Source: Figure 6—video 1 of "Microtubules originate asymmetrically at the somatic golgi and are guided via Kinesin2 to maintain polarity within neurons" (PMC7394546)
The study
The authors use dendritic arborisation (da) neurons of third-instar Drosophila larvae, dissected and imaged straight away, to ask where microtubules are made inside neurons and how their direction is controlled.

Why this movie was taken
It follows growing microtubules in the cell body (soma) of one class I da neuron, with no temperature change or knockdown. 221-Gal4 drives EB1-GFP (greyscale), which binds growing microtubule ends and appears as moving 'comets', typically plus ends, and ManII-mCherry (magenta), a Golgi marker. Left panel: overlay of both channels. Right panel: the same overlay with manually assigned comet tracks; the filled circle is a comet's latest position, and track colours carry no meaning. A marks the axon, D the dendrites. Widefield, single focal plane, one image every 3 s; the clock (min:s) runs from 00:00 to 04:30. Scale bar 10 µm.

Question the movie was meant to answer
Where in the soma do EB1-GFP comets first appear, and in which directions do they travel relative to the Golgi, axon and dendrites?

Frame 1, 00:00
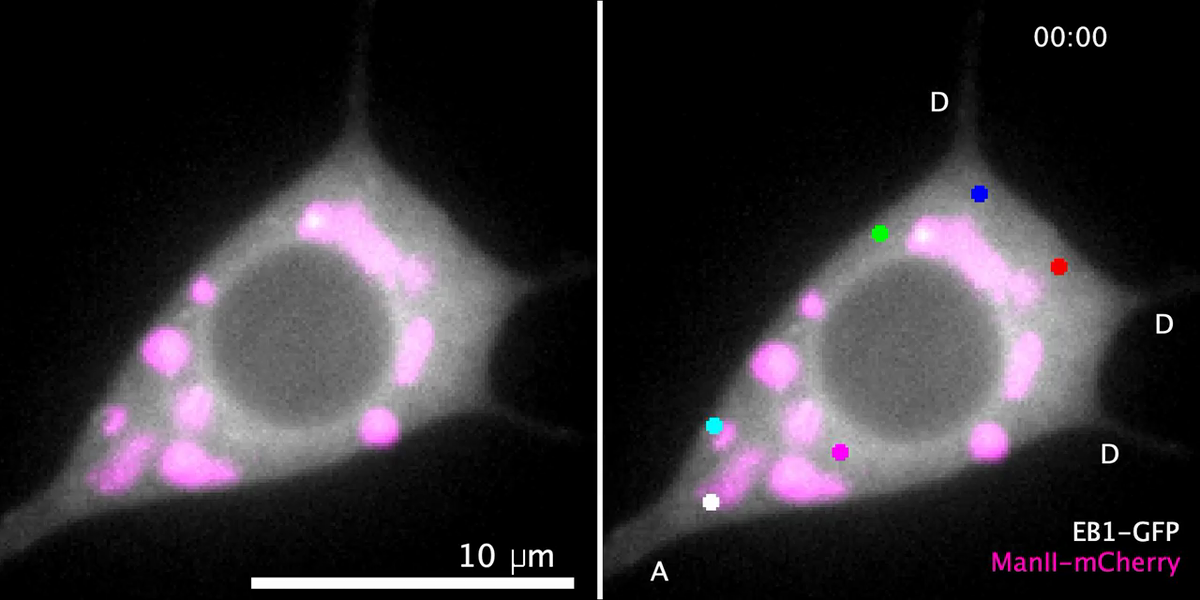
The soma of this class I da neuron is a junction between two opposite microtubule arrays. In other work on mature fly neurons, axonal microtubules point mostly plus-end-out and dendritic ones mostly minus-end-out, so a plus end growing from the soma into the axon fits the local array, whereas one entering a dendrite opposes it. The centrosome is generally reported to be inactive as an organising centre in these neurons, so new microtubules need other nucleation sites. The Golgi is a candidate, and in flies it exists as dispersed stacks rather than one ribbon.

Here, ManII marks about ten Golgi elements around the nucleus: a long one between the nucleus and the uppermost dendrite, and a cluster toward the axon. Much of the EB1-GFP is a diffuse cytoplasmic pool, dimmer in the nucleus, against which comets are faint. Six are marked, some near the dendrite bases, some beside Golgi toward the axon, so growing ends are already spread through the soma. An intense EB1-GFP spot coincides with the end of the long Golgi element; it may be a cluster of growing ends or a nucleation site, though in a single widefield plane it could simply overlap. One frame cannot reveal origins or directions; comets first appearing at this spot and moving away would support local nucleation.

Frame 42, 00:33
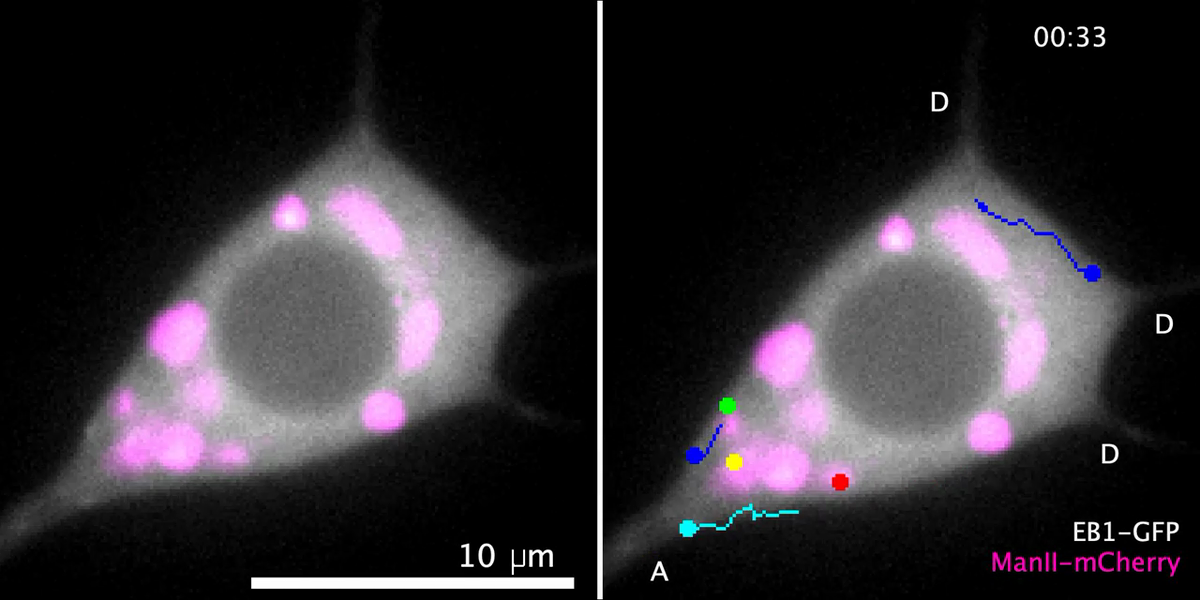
Microtubule growth in the soma is running along routes biased toward the axon, with up to nine ends marked at once at 00:03. Several plus ends start around the axon-side Golgi cluster and head for the axon, two of them reaching its base by 00:27. Another starts beside the round Golgi element near the lowest dendrite and also grows axonward. One site repeats: a comet marked there at 00:00 is followed by two more by 00:33, all beside the same small Golgi element, which suits local nucleation, although regrowth of existing microtubules could look the same.

Three ends grow toward the dendrites. Two are brief: one on the margin and one from the dendritic-side Golgi each cover about 0.9 µm before being lost by 00:12. The third follows the same margin from the uppermost dendrite to near the next dendrite's base, at roughly 0.13 µm/s, without entering.

The Golgi itself may be dynamic: the long element's tip separates as a distinct body, and its EB1-GFP spot goes with it, so chance overlap is less likely. No tracked comet clearly leaves the spot; the nearest starts over 1 µm away, creeps about 0.6 µm axonward and is gone by 00:12.

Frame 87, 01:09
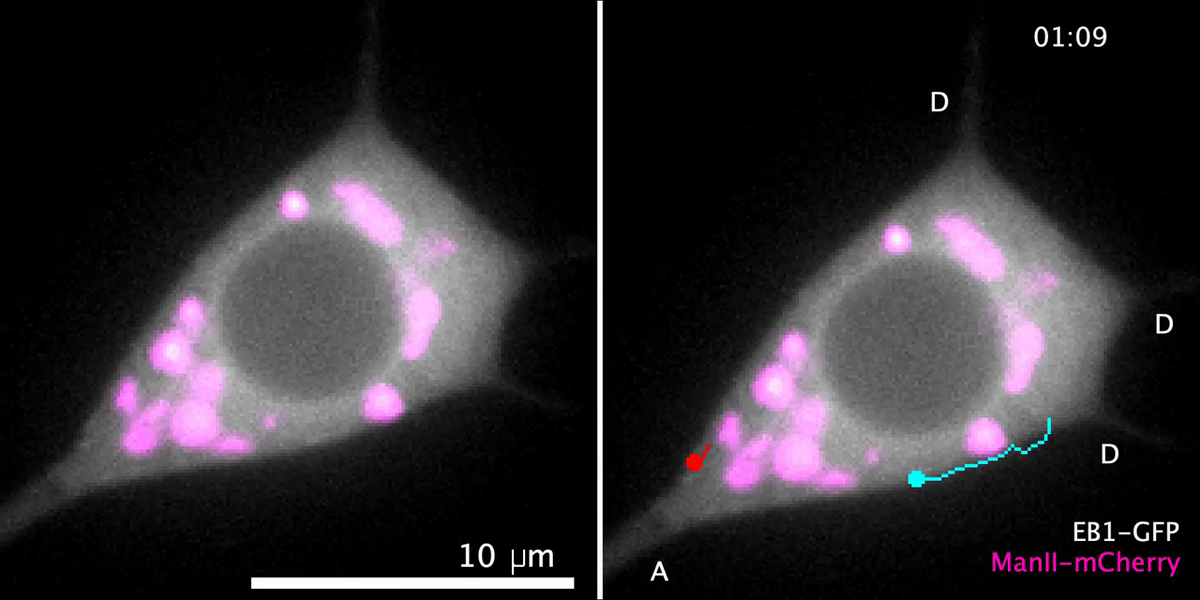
Microtubule growth in the soma still favours the axon, with fewer marked ends by 01:09. All the ends marked on the axon side at 00:33 run axonward, and at 00:48 two more appear along that cluster's lower margin and do the same. At 01:00 another starts just axonward of the small Golgi element used repeatedly before, which again suits local nucleation, though regrowth of existing microtubules would look alike.

One end starts elsewhere: it appears at 00:36 near the lowest dendrite's base, over 1 µm from the round Golgi element. It turns axonward past that element, speeding up from about 0.1 to 0.2 µm/s. It may belong to a minus-end-out dendritic microtubule growing into the soma. The end from the uppermost dendrite reaches the next dendrite's mouth at 00:45, then is lost without visibly entering.

The Golgi elements sharpen together around 00:51, so their apparent splitting may be focus. The bright spot near the uppermost dendrite persists, but no tracked end leaves it.

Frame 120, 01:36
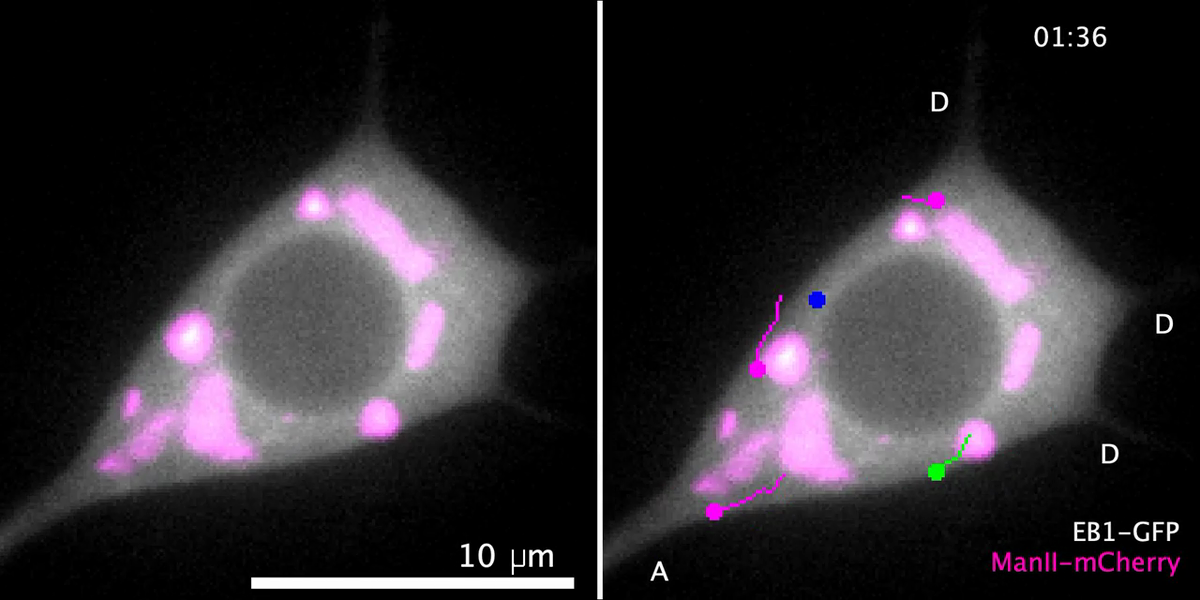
Growth starts pick up again: the soma has five marked plus ends by 01:36, against two at 01:09. At 01:30 a growing end appears less than 1 µm from the centre of the Golgi element carrying the intense EB1-GFP spot. This is the first tracked end to begin beside that spot, and it moves across the soma near the uppermost dendrite's base, not toward the axon. The round Golgi element near the lowest dendrite also yields a second axonward end at 01:27. Repeated starts there suit local nucleation, though pause and regrowth remain possible.

Most other ends still run axonward at about 0.1–0.2 µm/s. One reaches the axon's base by 01:27, and another passes along the margin beside the axon-side Golgi. The end from the lowest dendrite crosses almost 9 µm of soma before being lost at that cluster after 01:33. At 01:36 one appears just over 1 µm from the edge of the nearest visible Golgi (about 2 µm from its centre), so not every start abuts Golgi, unless that Golgi is out of focus.

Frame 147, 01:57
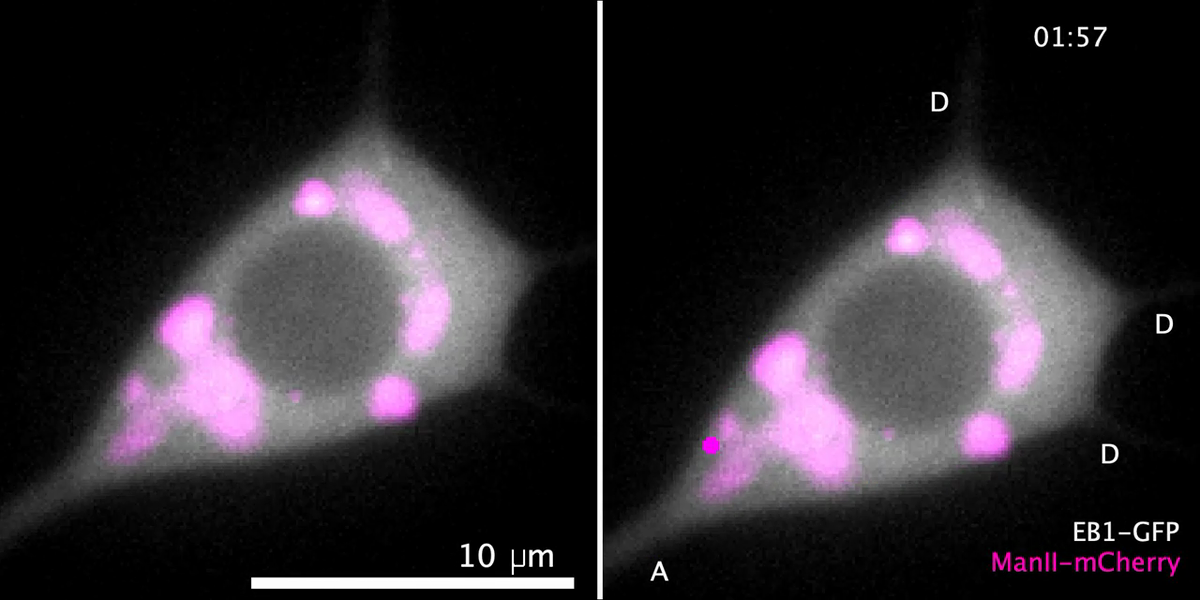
The soma's burst of microtubule growth subsides: five marked ends at 01:36 fall to one by 01:57. The end that began beside the EB1-GFP-rich Golgi element supports two-way output from the soma. It grows about 3.4 µm from its start (roughly 0.18 µm/s), passing the mouth of the uppermost dendrite without entering, and is last marked at 01:51. The other four run axonward. One nears the axon entrance by 01:39; the one that began away from visible Golgi passes toward the round axon-side element; the second end from the Golgi near the lowest dendrite is lost at the cluster's edge.

Three ends vanish within about 6 s, between 01:48 and 01:54. Catastrophe is possible, but the Golgi elements blur together and lose their bright EB1-GFP centres, so focal drift probably contributes. At 01:57 a track begins beside a small axon-side Golgi element. It is under 1 µm from where a slower axonward end was last marked, so it may be that same microtubule continuing rather than a new start.

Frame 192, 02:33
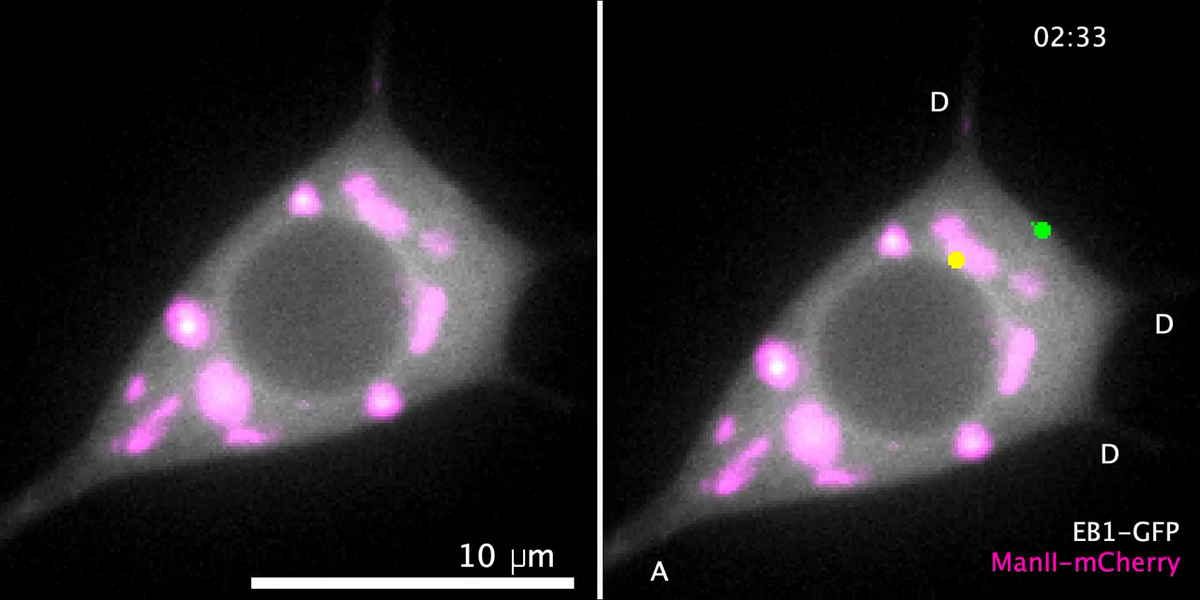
The soma again starts microtubule growth, mostly beside Golgi, rising from one marked end at 01:57 to five at 02:21. At 02:06 a second tracked end appears at the EB1-GFP-rich element near the uppermost dendrite. Unlike the first, it skirts the element and grows axonward along the soma margin at about 0.15 µm/s, so growth starting here can take different directions. The Golgi near the lowest dendrite has its third axonward start at 02:15, and the axon-side round element, whose EB1-GFP centre has brightened, has another by 02:21. Repeated starts suit local nucleation, though regrowth still fits.

Near the axon entrance, one slow end is lost after 02:09. At 02:15 another appears almost 1 µm nearer the soma and reaches the axon's base by 02:30; it could be a second microtubule, or the first rescued after shrinking.

The Golgi sharpens as counts rise, so the earlier lull was probably partly focal. By 02:33 these ends are gone; two new ones mark the dendritic side, one beside the long Golgi, one at the margin about 1.5 µm from visible Golgi. Meanwhile a ManII punctum appears in the uppermost dendrite at about 02:24 and moves toward the soma, probably by motor transport.

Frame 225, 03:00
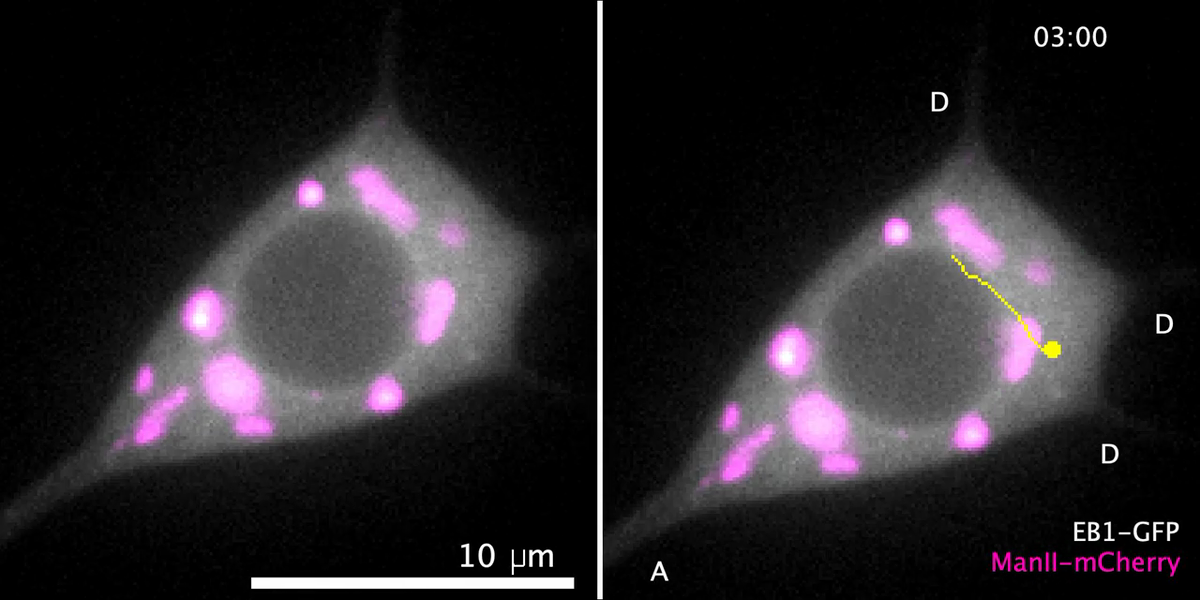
Microtubule growth in the soma now leans toward the dendrites, weakening the earlier axonward bias for this interval. Both ends marked at 02:33 grow to the dendritic side. The one from the nuclear face of the long Golgi element runs about 4 µm at roughly 0.15 µm/s, passing a second element to reach the cytoplasm between the two lower dendrites by 03:00. Its start suits Golgi-linked nucleation, and its direction shows that growth beginning beside Golgi need not go to the axon.

The margin end repeats the earlier route toward the middle dendrite, pausing near 02:42–02:45 and again within 1 µm of the mouth at 02:51–02:54. It is lost by 02:57 without visibly entering. The Golgi stays sharp, so focal drift is a weaker explanation; catastrophe near the mouth is plausible, which would help protect the dendrite's minus-end-out array.

Only one new end appears, at 02:36, over 1 µm from visible Golgi. It heads axonward and is gone by 02:51. The ManII punctum in the uppermost dendrite reaches its base by 02:42, about 1.6 µm after first appearing, and stalls there.

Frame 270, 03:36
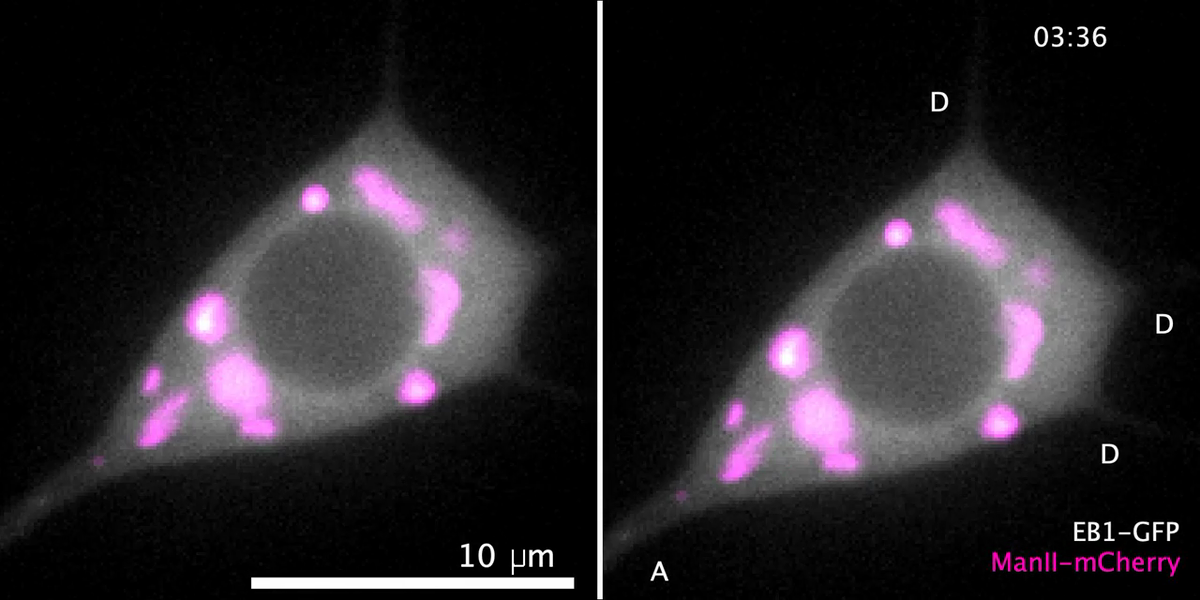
The soma sends growing ends both ways in this interval, then falls to none marked by 03:36. The end from the long Golgi element continues at about 0.15 µm/s to within 1 µm of the lowest dendrite's mouth, where it is lost after 03:12 without visibly entering. Of four new ends, three start within about 1 µm of Golgi. One, beside the EB1-GFP-rich axon-side element, stalls for about 3 s before growing axonward, another runs axonward from the neighbouring cluster, and a third passes the faint dendritic-side element toward the margin. The fourth begins almost 2 µm from visible Golgi, near the middle dendrite's base, and barely advances. Nucleation or regrowth could explain each. The Golgi stays sharp, so gross focal drift is unlikely to explain the lull.

The Golgi is also being moved. The element near the lowest dendrite slides about 0.7 µm axonward by 03:15, then about 1.6 µm dendriteward by 03:33. A small ManII punctum separates from the axon-side cluster and jumps about 0.8 µm to the axon entrance between 03:18 and 03:21. Both movements are probably motor-driven.

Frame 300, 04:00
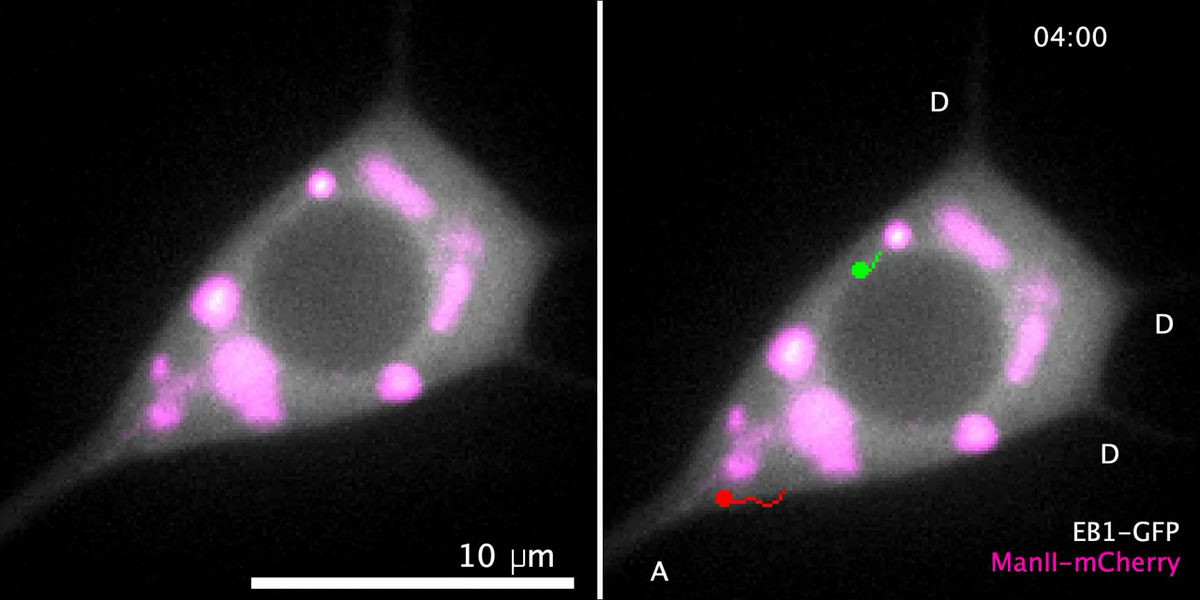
Microtubule growth restarts in the soma after the lull, and the EB1-GFP-rich Golgi element near the uppermost dendrite has its third tracked start. The end appears at 03:54 about 0.5 µm from that element's centre and grows axonward at roughly 0.16 µm/s between nucleus and margin. This third start suits nucleation there, although regrowth of a stable microtubule still fits.

Another end begins at the outer edge of the long Golgi element at 03:42, growing toward the margin on the dendritic side at about 0.24 µm/s. It is lost by 03:51 without approaching a dendrite mouth. The third starts at 03:45 about 1 µm from visible Golgi and runs along the lower margin toward the axon.

The Golgi near the lowest dendrite drifts back axonward by almost 0.8 µm, so its earlier shift was not sustained dendriteward transport. The ManII punctum also reverses: it waits at the axon entrance until about 03:45, then returns roughly 0.9 µm to the edge of the axon-side cluster by 03:54. Neither cargo keeps one direction, as expected if opposing motors pull on it or tracks of both polarities are available.

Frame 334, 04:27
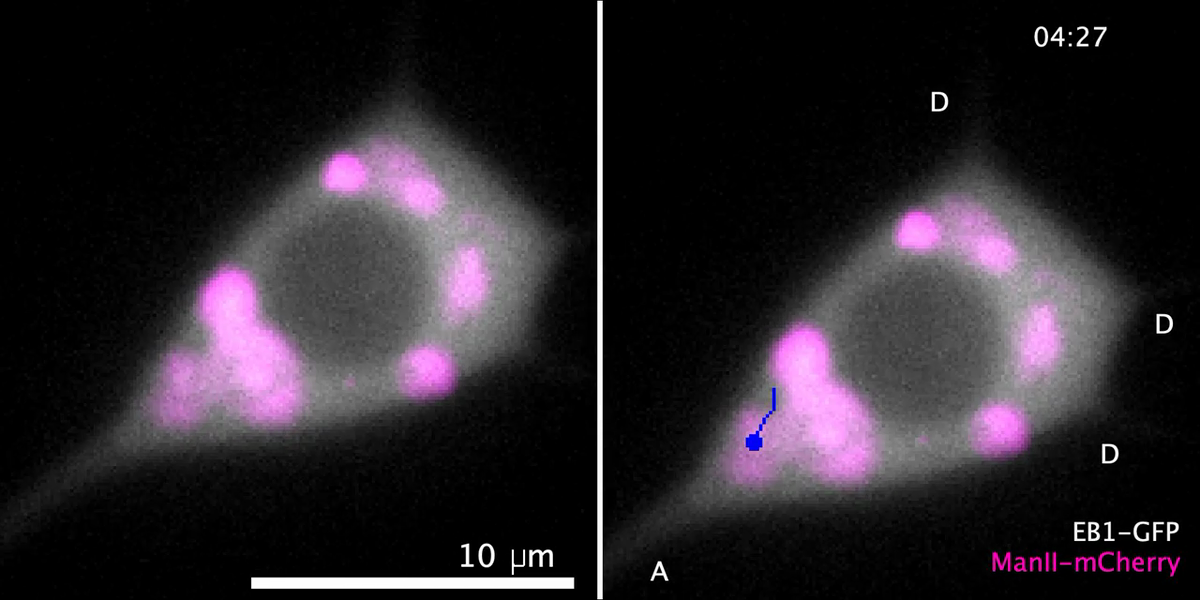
The soma keeps sending most microtubule growth toward the axon. The lower-margin end advances about 2.2 µm to the axon's base by 04:15, about as far as the deepest ends marked earlier, and would fit the plus-end-out array there. The end from the EB1-GFP-rich element near the uppermost dendrite grows round the nucleus to the EB1-GFP-rich axon-side element by 04:18. Another end has by then begun about 1 µm from that element's centre, on its axonward face, and grows axonward at roughly 0.15 µm/s. Both are marked at once, so this is not simply a continuation; nucleation or regrowth could explain it.

On the dendritic side, an end starts over 1 µm from visible Golgi and follows the margin toward the middle dendrite, but is lost about 2 µm short of its mouth.

Two ends disappear by 04:21 as the Golgi blurs, so focal drift may contribute. Apparent merging of Golgi elements by 04:27 is probably also focal, not fusion.

